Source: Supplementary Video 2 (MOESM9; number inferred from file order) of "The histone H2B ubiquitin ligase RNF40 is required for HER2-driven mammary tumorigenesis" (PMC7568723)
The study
The authors use patient tumour samples, a mouse mammary carcinoma model and human HER2-positive breast cancer cell lines to ask what RNF40, which helps attach a single ubiquitin to histone H2B, does in this cancer type.

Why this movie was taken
It is part of the cell culture tests of growth and survival after siRNA knockdown. The label reads "HCC1954 - siRNF40": human HCC1954 breast cancer cells transfected with siRNA against RNF40. It is a single panel of greyscale images with no visible fluorescent marker; the exact imaging mode is not stated. The printed field is 1.70 x 1.27 mm, with a 300 µm scale bar. The printed clock runs from day 0, 0:00 to day 7, 20:00; the interval, and how time zero relates to transfection, are not stated. The control is not in this file.

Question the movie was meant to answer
How do the number, coverage, shape and survival of RNF40-siRNA-treated cells change, or not, over nearly eight days?

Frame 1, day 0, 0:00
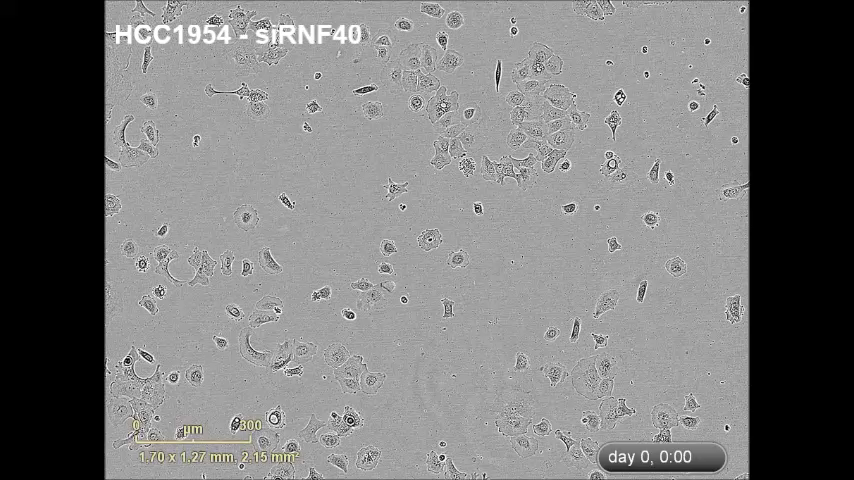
HCC1954 is a human breast carcinoma line that carries extra copies of HER2, a receptor whose signalling through PI3K–AKT and MAPK is known to drive growth and restrain apoptosis. RNF40 works with its partner RNF20 to attach one ubiquitin to histone H2B, a mark that accompanies transcribing RNA polymerase II and helps keep certain genes expressed. The siRNA destroys RNF40 mRNA, so existing protein and then the histone mark should fade over days. The experiment asks whether these cells can still divide, spread and survive. Nothing here reports knockdown directly, and without the control, any change cannot be assigned to RNF40 from this movie alone.

At time zero the culture is sparse but largely attached. Many cells sit alone, flattened with scalloped or spiky margins, which suggests active adhesion and protrusion, while others hold together in small cobblestone islands, as epithelial cells do when they keep cell–cell contacts. Most of the substrate is bare, so crowding should not yet limit growth. A few cells are compact and round, and smaller dense bodies lie among them; these could be dividing, poorly attached or dying cells, perhaps stressed by plating or transfection, and one frame cannot separate these.

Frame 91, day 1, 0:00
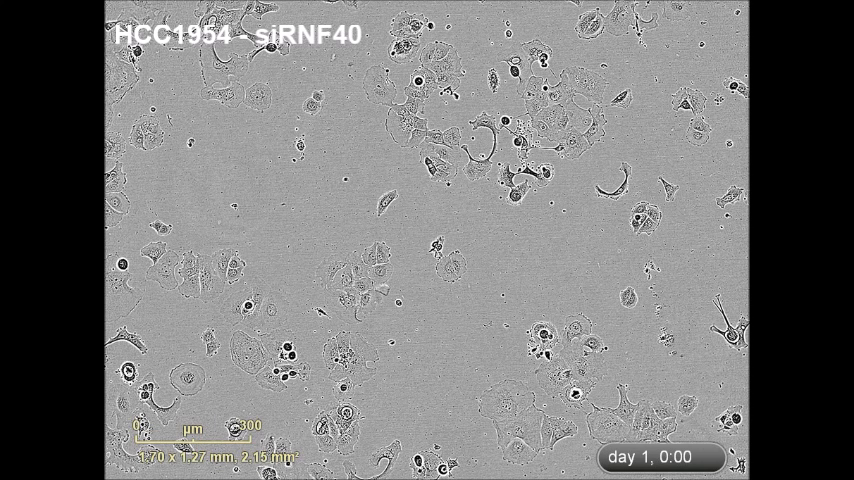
The culture expands slightly while it also loses cells: the covered area grows by about a quarter over the first day, from division and from survivors flattening into broader sheets. The clearest case is a lone cell to the right of the upper island. It gives way to a touching round pair by 4:00, flattens as two cells by 8:00, and forms a group of about five by day 1. Its isolation makes division the likely main source; elsewhere, migration and adhesion could also gather cells. Contacts are unstable: gaps open within the upper island, and the cells bordering them bend into thin crescents, probably as actomyosin tension pulls against the remaining adhesions. Crescents were present at the start, so they are not a new response.

Dense round cells become common after the first hours. Some are probably mitotic, but by day 1 several sit among clustered blebs and fragments, which points to death, possibly apoptosis. Below the island, one cell spreads widely and then appears to collapse into a small dense remnant within about four hours. Loss of RNF40-dependent gene expression could lower survival, but transfection stress or this line's ordinary turnover could look the same. Most substrate remains bare, so crowding is not the cause.

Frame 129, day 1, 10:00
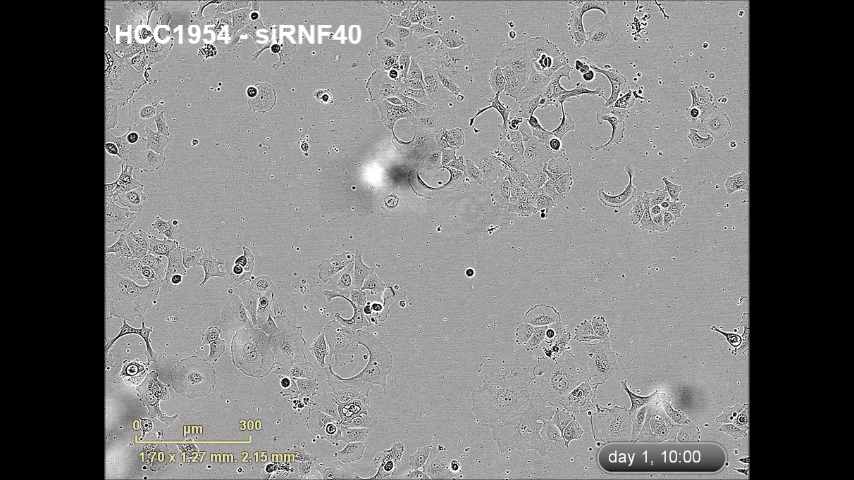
Growth now edges ahead of loss in places, although cells are still dying. The upper islands thicken into more continuous cobblestone sheets. The isolated compact group to their right grows from about five cells to roughly twice that, with cells still in contact. Its separation makes division the likely main source, though a spiky neighbour seems to have joined it. This means at least some cells still cycle, but knockdown in these particular cells is unknown.

Death runs alongside. A small pair of cells left of the upper island holds its shape for over six hours, then condenses within about two into a dense, blebbed remnant, as in apoptosis. A dense sphere appears beside a spread cell and stays round for at least three hours, longer than most mitoses, so it is probably arrested, dying or loosely attached.

New crescents form at sheet edges, but a lone crescent persists throughout, so neighbours' adhesions are not required, as I implied earlier; contraction between substrate anchors probably suffices.

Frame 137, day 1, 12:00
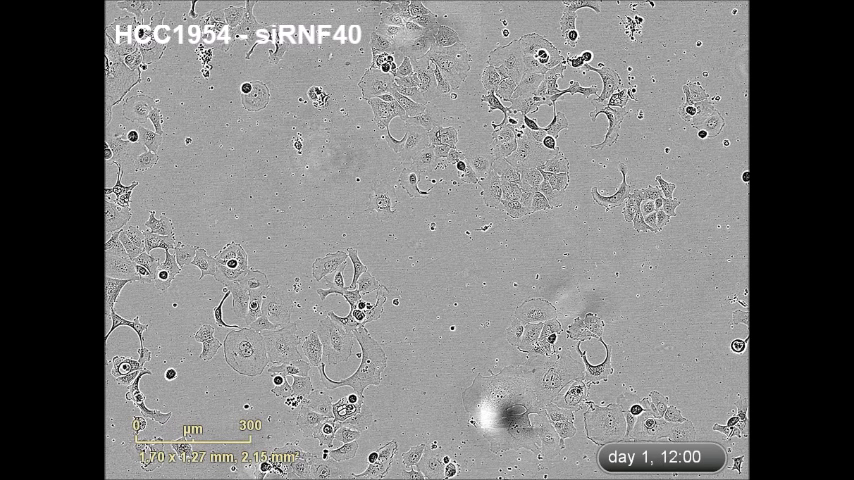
The cells mainly reshape over these two hours, with no clear net growth. A flat polygonal cell beside the lower-right group bends into a crescent around a round gap. Meanwhile, the large crescent below the upper island shortens to a thin arc with a faint, spread margin around it. Crescents therefore form within hours and at least one seems to relax, which suggests a shifting balance between actomyosin contraction and re-spreading rather than a committed step to death. Near that arc, a small rounded cell flattens and sends out short spiky protrusions, so some cells can still strengthen their adhesion.

Loss continues: a compact body left of the upper island breaks into a blebbed cluster, probably apoptosis. The lone sphere in the open centre is no longer there, so it was probably unattached. At the right-hand small group, a flattened cell appears to round up, but mitosis and early death look alike here. None of this can yet be assigned to RNF40.

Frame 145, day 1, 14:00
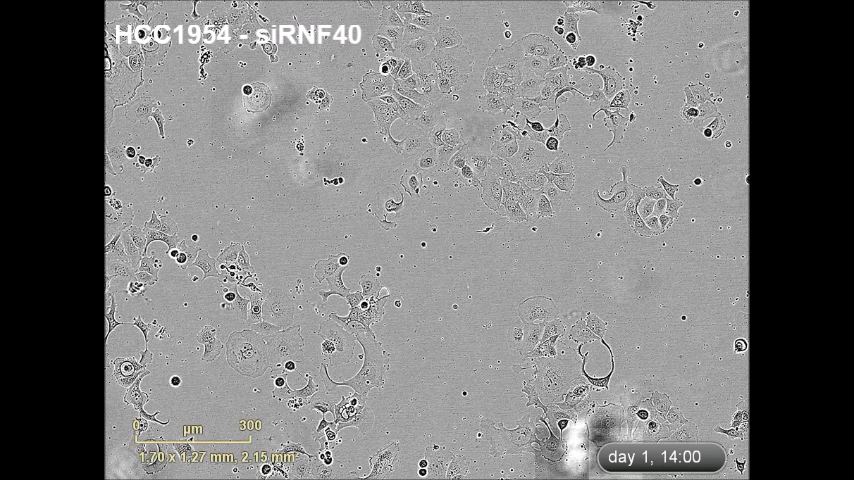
The cells keep remodelling their adhesions, and losses offset gains, so the covered area stays level while rounded bodies start to increase. In the lower-right group, the crescent cell loses the spread margin outside its arc and stretches into two thin arms around a larger gap, as if contraction is winning over its remaining anchors. Nearby, a very broad, thin cell pulls in and leaves a ragged, spiky edge, which suggests retraction from adhesions that let go unevenly; an optical artefact hides part of it.

The shape change still looks reversible. The crescent beside the small right-hand group broadens around a visible nucleus, while the spiky cell below the upper island, which had just spread, now curls into a crescent. Re-spreading is therefore not lasting recovery for every cell.

Death is clearest on the left, where attached cells give way to dense spheres and blebbed fragments, probably through apoptosis. In the upper-right island, a rounded, two-lobed body gives way to flat cells. It had stayed rounded for about ten hours, too long for an ordinary mitosis, so this is either a delayed division or rounded cells that spread again.

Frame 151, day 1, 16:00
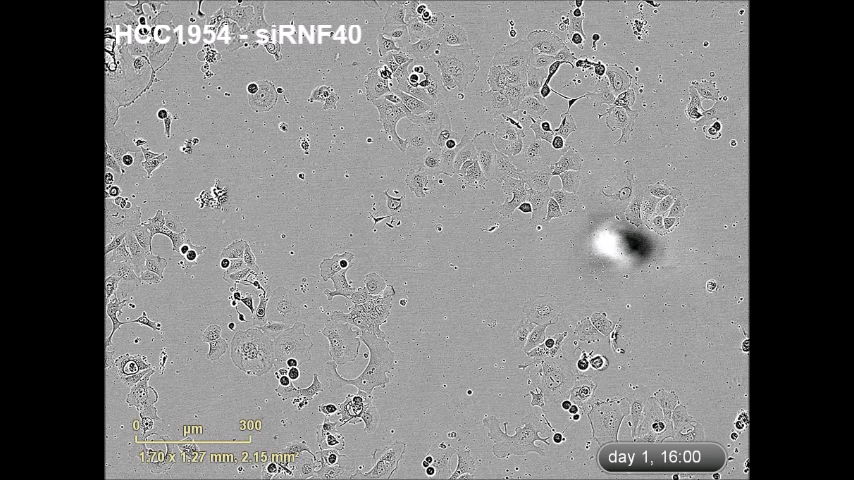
Contraction now ends in collapse for at least one cell, while others relax. In the lower-right group, the two-armed crescent cell is gone within two hours. A shrivelled strip lies where its right arm stood, and two round bodies sit near its former body. Probably its anchors failed and it tore or rounded up, although some of these bodies could have drifted in. So my earlier view that crescents are not a step toward death holds only for some cells: the one beside the small right-hand group thins and flattens around its nucleus, and that group stays cohesive.

In the upper-right island, a gap widens and its bordering cells are drawn into dark, thin strands carrying rounded bodies, as if tension is outpulling adhesion. Near the lower edge, a dense sphere trails straight threads, probably retraction fibres, which mitotic rounding also leaves. Rounded bodies become more common while the covered area has not yet fallen, so rounding and death are rising inside a culture that is still spread. RNF40's role remains untested here.

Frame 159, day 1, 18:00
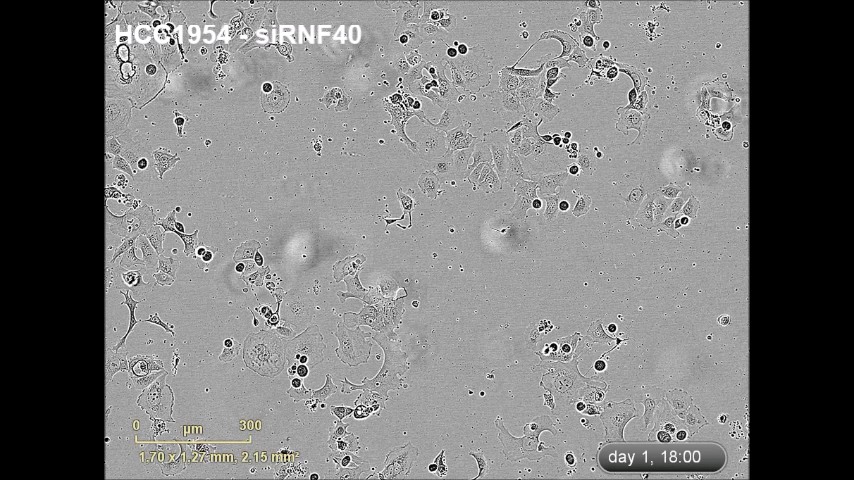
The upper-right island is now tearing open because its cells' contraction probably exceeds what their adhesions can hold. The dark, thin cell bridging the gap is gone, and nothing spans it any more. On the left margin, the strand-like cells shorten into compact bodies. On the right margin, a flat cell with a clear nucleus is drawn into a narrow crescent, and a new arch with a taut thread forms above. The break supports the earlier view that tension was outpulling adhesion there.

Below the gap, spread cells give way within two hours to a chain of dense spheres and fragments, consistent with apoptosis. At the island's lower edge, two angular cells appear to round up; mitosis cannot be excluded.

Not all cells are failing. The crescent beside the small right-hand group loses its arc and regains a compact, spread outline, and that group stays cohesive, though one small member seems to condense or round up. Rounded bodies keep increasing, but the covered area holds, and their cause remains open without the control.

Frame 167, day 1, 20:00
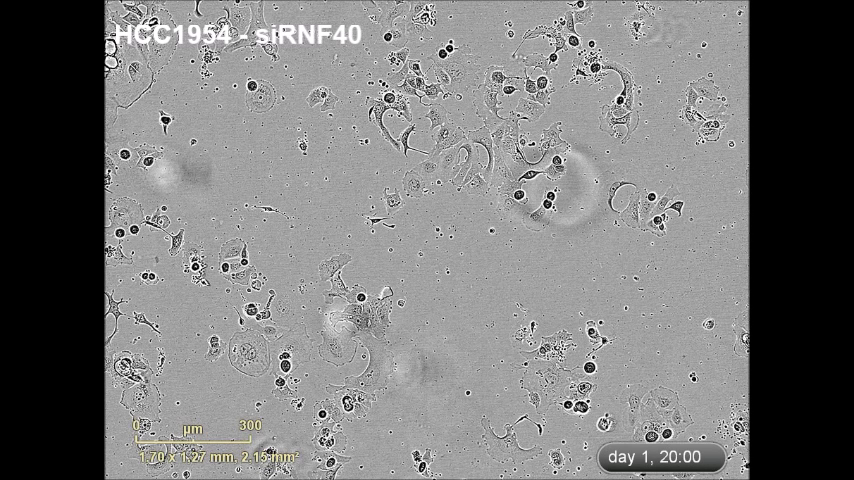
The left-hand island now breaks up, so contraction and death reach a group that was still a cobblestone patch two hours ago. Its flat cells largely disappear from the interior; dense spheres lie there, including a small haloed pair close to where two polygonal neighbours stood, consistent with apoptosis. The cell bridging its right edge is drawn into a compact body on a thin thread, as if contraction outlasted most of its anchors.

Small crescents open between cells inside the upper island. Beside the small right-hand group, the cell that had just re-spread curls around a round gap again, which suggests that contraction and spreading can alternate in one cell. That group, which I called cohesive, now loosens into angular cells with rounded bodies.

The very broad cell at lower left stays spread and seems to show two nuclei, perhaps from failed cytokinesis or fusion. Survival clearly differs between cells, but RNF40's part remains untested here.

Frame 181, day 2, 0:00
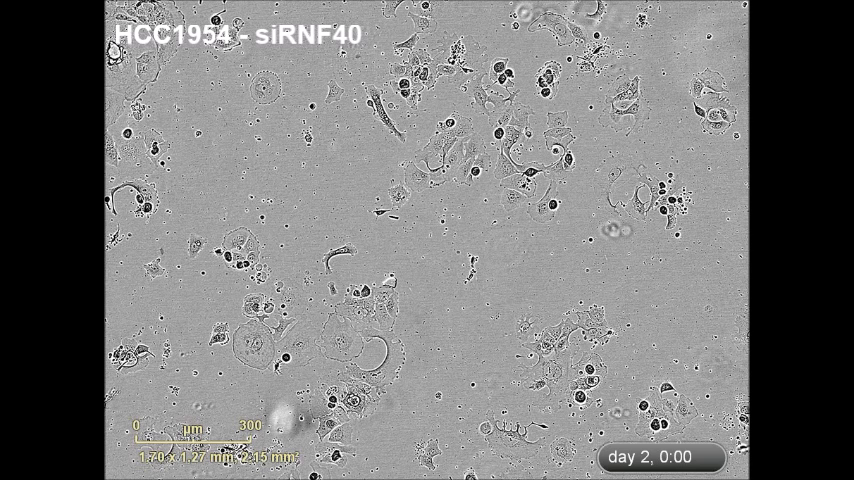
Many cells that contracted can still spread, but over these four hours the re-spreading only replaces losses and wins no net ground. In the upper-right region, the arch with its taut thread opens into a flat cell with a visible nucleus. The long crescent to its right first collapses into a compact, blebbed body within two hours, yet spread cells occupy that spot two hours later. In the upper island, several gaps between cells close back to cobblestone. Renewed protrusion and adhesion probably outweigh actomyosin tension in these places.

The haloed pair I read as apoptotic on the left gives way to a small spiky, flat cell; if this is the same material, it was rounded but alive. The very broad neighbour still shows two nuclei, which supports binucleation.

Recovery is uneven. A broad flat cell at lower left vanishes within two hours, while the small right-hand group largely gives way to dense spheres and fragments, its crescent gap widening. RNF40's role remains untested.

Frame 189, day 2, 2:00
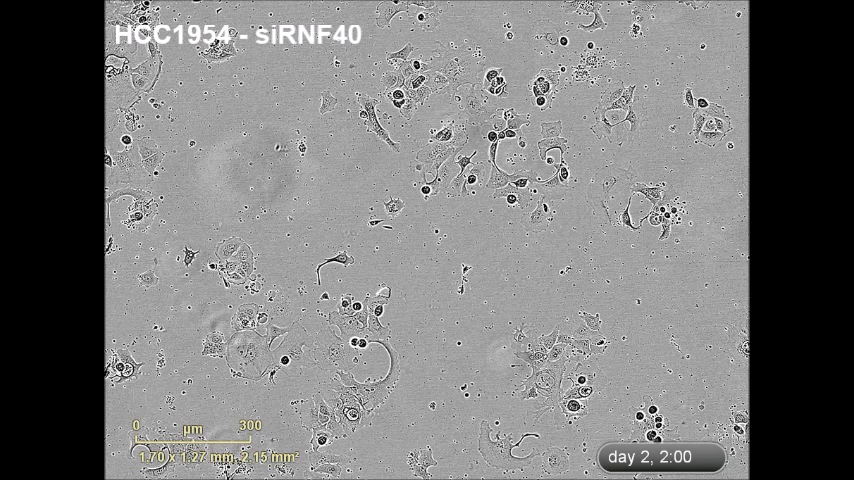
Contraction regains the lead, so the re-spreading I described was temporary for many cells. In the upper island, some newly closed contacts reopen and a neighbour shrinks into a dark, spiky star; further right, cells are drawn into a long strand. On the left, a flat cell condenses into a spiky body, while the lone crescent pulls its rear into a thin tail behind a still-spread end, as in incomplete rear retraction. These changes fit actomyosin tension exceeding adhesion.

Loss is also abrupt: an isolated, round, fully spread cell at upper left disappears, and the small bottom-right group loses its flat cells, leaving dense spheres. Death or detachment could explain both.

Some cells do better. In the compact left-hand group, dense bodies at its edge, including a touching pair, give way to more flat cells with nuclei, possibly daughters re-spreading after division. The binucleate cell stays broad. RNF40's role remains untested here.

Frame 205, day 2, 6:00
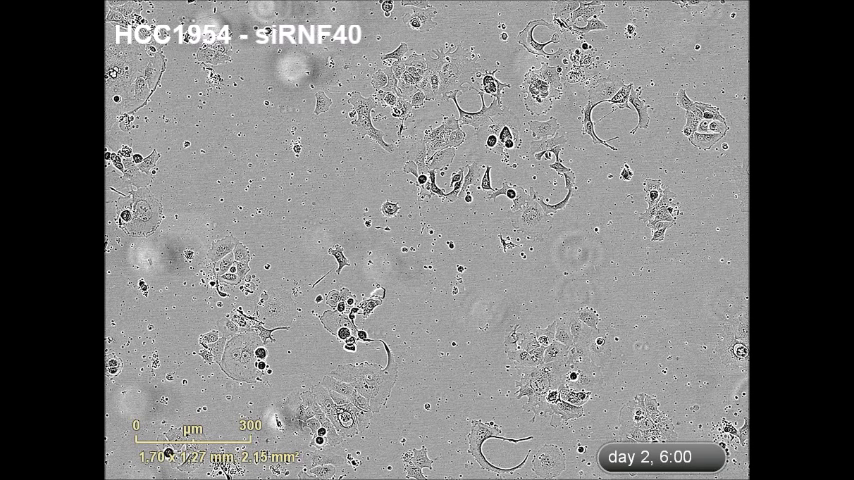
Rounding and contraction prove reversible for some cells and terminal for others. At bottom right, dense spheres give way within two hours to a flat, granular patch, and the spheres of the small right-hand group to angular, attached cells. I read those losses as death or detachment, but some of those cells had probably only rounded up. At the left edge a crescent cell re-spreads into a disc around its nucleus, and part of the large lower crescent refills with flat sheet, so these cells can still rebuild adhesions.

Elsewhere tension wins: in the upper-right trio, a small gap opens into two long arms, and the bottom crescent's arms thin. The lone crescent's tail thins to a straight thread, but its tip stays where it was, so the rear anchor holds and retraction remains incomplete.

Loss continues. A small spiky cell on the left shrivels in under two hours, and the binucleate cell's thin neighbour vanishes, leaving dense bodies, possibly apoptotic. The binucleate cell itself and the compact group above stay spread. RNF40's part remains untested here.

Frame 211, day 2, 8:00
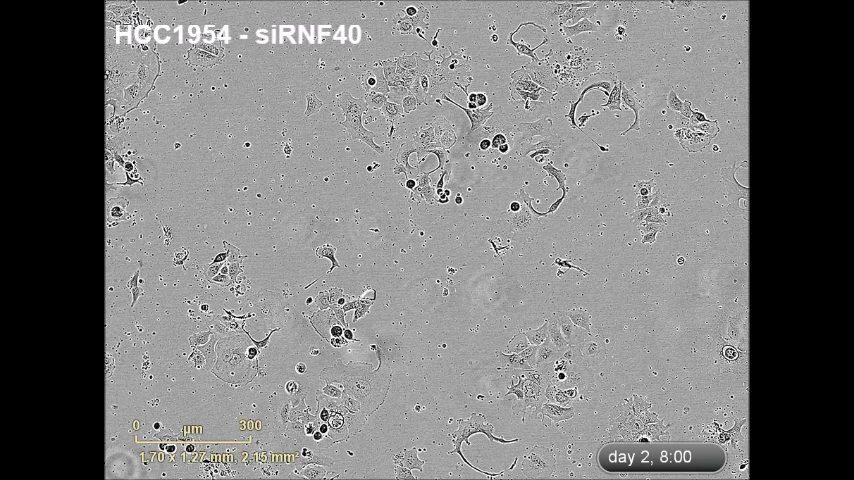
Local re-spreading continues, but it gives no net recovery because other cells contract or fail over the same two hours. At the left edge, the disc I described as rebuilding its adhesions has largely gone, leaving a dense body on a small spread fringe, so that recovery was brief. Below it, a dense two-part body gives way to an attached, two-lobed spindle, perhaps a daughter pair spreading after division. The lone crescent's front fans out while its thin tail persists, so protrusion resumes without the rear fully releasing.

Tension wins in the centre: the cobblestone patch below the upper island opens into crescents, and its lower strand collapses largely into dense spheres, probably by detachment or apoptosis. The far-right cluster turns granular and blebbed along its lower side. The binucleate cell stays broad, so prolonged survival is still possible, but RNF40's role remains untested.

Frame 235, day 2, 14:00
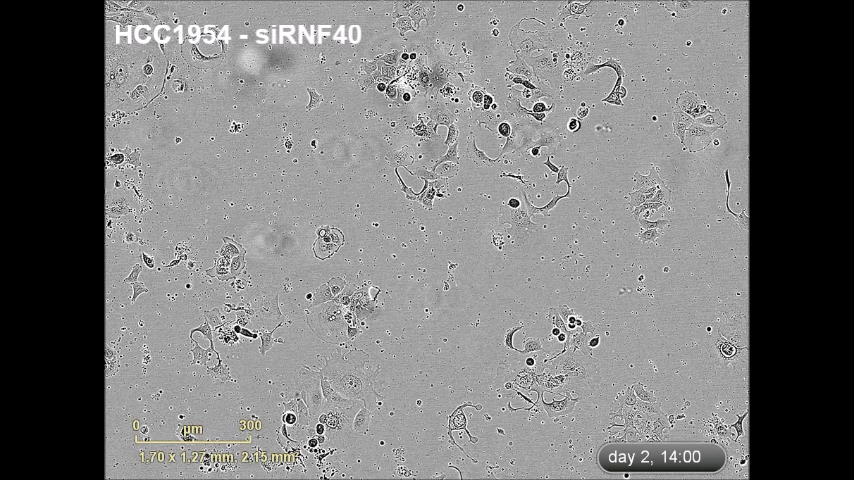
Cells now diverge sharply, because the ability to rebuild adhesions after contracting differs between them; there is still no clear net expansion. The lone crescent rounds into a compact, lobed body by 10:00, with its thin tail lying beside it, and by 14:00 has spread as a two-lobed disc without a tail. Either its last rear anchor broke and protrusion resumed on all sides, or it rounded to divide; the two lobes fit a division, perhaps an incomplete one. The far-right cluster, whose granular, blebbed side I read as failing, becomes flat polygonal cells in contact, so that state was reversible, or neighbours spread over the lost area.

The binucleate cell, my example of prolonged survival, stays broad until 12:00 and is gone by 14:00. It leaves debris, angular neighbours and the dense rod that already lay at its edge. So abrupt a loss fits anchorage failure or apoptosis. The bottom crescent contracts into a compact body on thin arms, while the lower-right cobblestone group opens into crescents with dense spheres. RNF40's role remains untested here.

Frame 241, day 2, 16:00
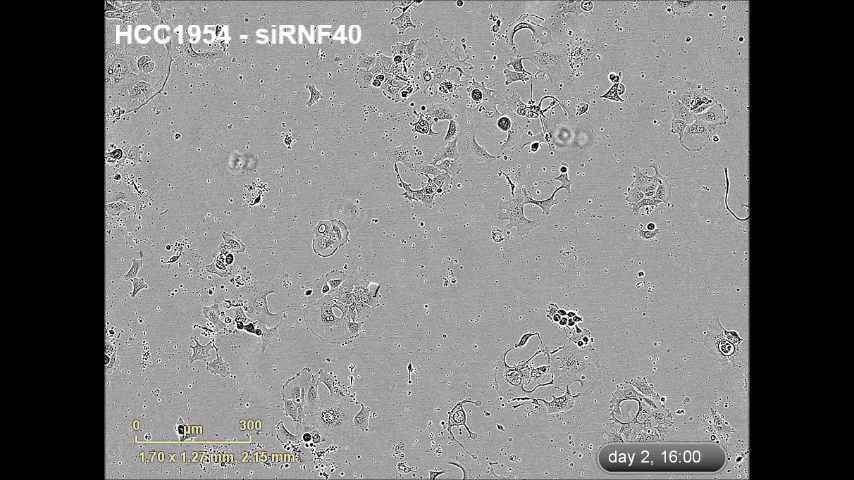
Survival stays uneven: one cell spreads further while others contract or collapse, so the culture makes no clear net expansion. The disc-shaped survivor broadens, and its two lobes each appear to hold a nucleus. This favours mitosis as the reason it rounded, although failed cytokinesis or a neighbour enclosed within it could look similar. In the upper island the cobblestone cells hold their contacts, but several dense spheres remain among them, so rounding there has not clearly resolved; floating material hid part of that island two hours earlier.

Contraction wins elsewhere. The long hooked cell in the upper right shortens into a compact body bearing spheres, while cells in the central strand collapse onto taut, radiating threads, probably because tension outpulls failing adhesions. A round gap opens in the bottom-right sheet, showing that its recovered contacts remain weak. Above the lower-right group, flat cells give way to packed dense spheres, consistent with apoptosis or shared rounding. RNF40's role remains untested here.

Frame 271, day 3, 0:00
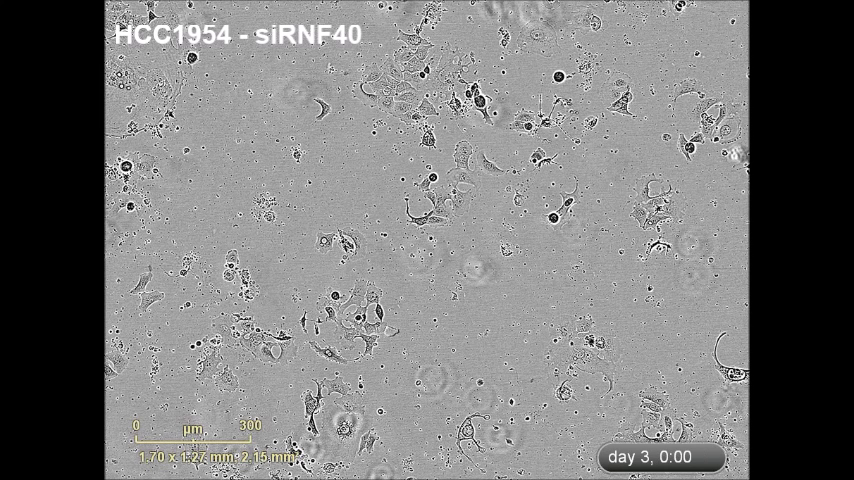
The cells keep contracting and re-spreading, but attached groups fragment and the culture still makes no clear net gain. The star-shaped cell right of the central strand shows the sequence: it draws into a wide, thin ring within two hours, collapses to a dense sphere in the next two, then stays round for at least four. That is long for normal mitosis, so its anchors probably failed under actomyosin tension, leaving it arrested or dying. The compact left-hand group's broad cell likewise thins into a long arc that later breaks up, leaving angular, loosely joined cells.

Collapse is not always final. The lower-right crescents give way largely to spheres, yet a thin, flat sheet occupies that area within hours, and the upper island regains cobblestone contacts. The two-lobed disc breaks into a small polygonal cell and a dense body with a spread fringe, perhaps delayed separation or partial death. More out-of-focus rings, probably floating cells, suggest that detachment contributes to loss. RNF40's role remains untested here.

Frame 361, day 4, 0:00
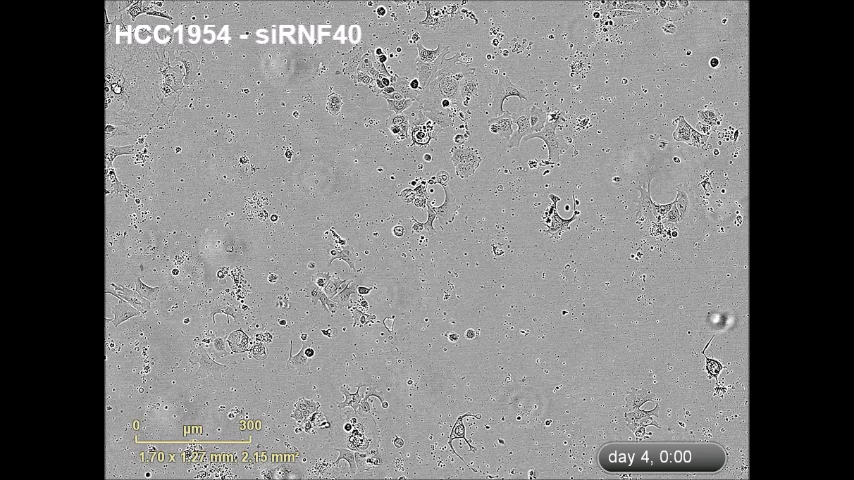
Loss now clearly outpaces recovery, so the culture thins over this day. The thin sheet in the lower right, which I had read as recovery, opens into a wide ring by 8:00, breaks into an arch by 12:00 and is almost gone by 16:00; probably tension tore its weak contacts and anchors. The upper island also loses cobblestone cells to dense spheres, though a few broad, flat, granular cells remain. Debris accumulates, consistent with continuing apoptosis.

Some cells still rebuild adhesions. Beside the upper island, flat cells gather into a small attached group, by migration, division or both. Right of the central strand, a dense sphere on a spindle gives way to a cell that broadens into a disc until 18:00, then shrivels into a blebbed crescent within six hours. If this is the sphere I called arrested or dying, its rounding was not yet terminal. The bottom armed cell keeps the same outline all day, as still as the debris around it, so it is either held in balanced tension or already a dead remnant. The decline fits weakened survival after knockdown, but RNF40's role remains untested.

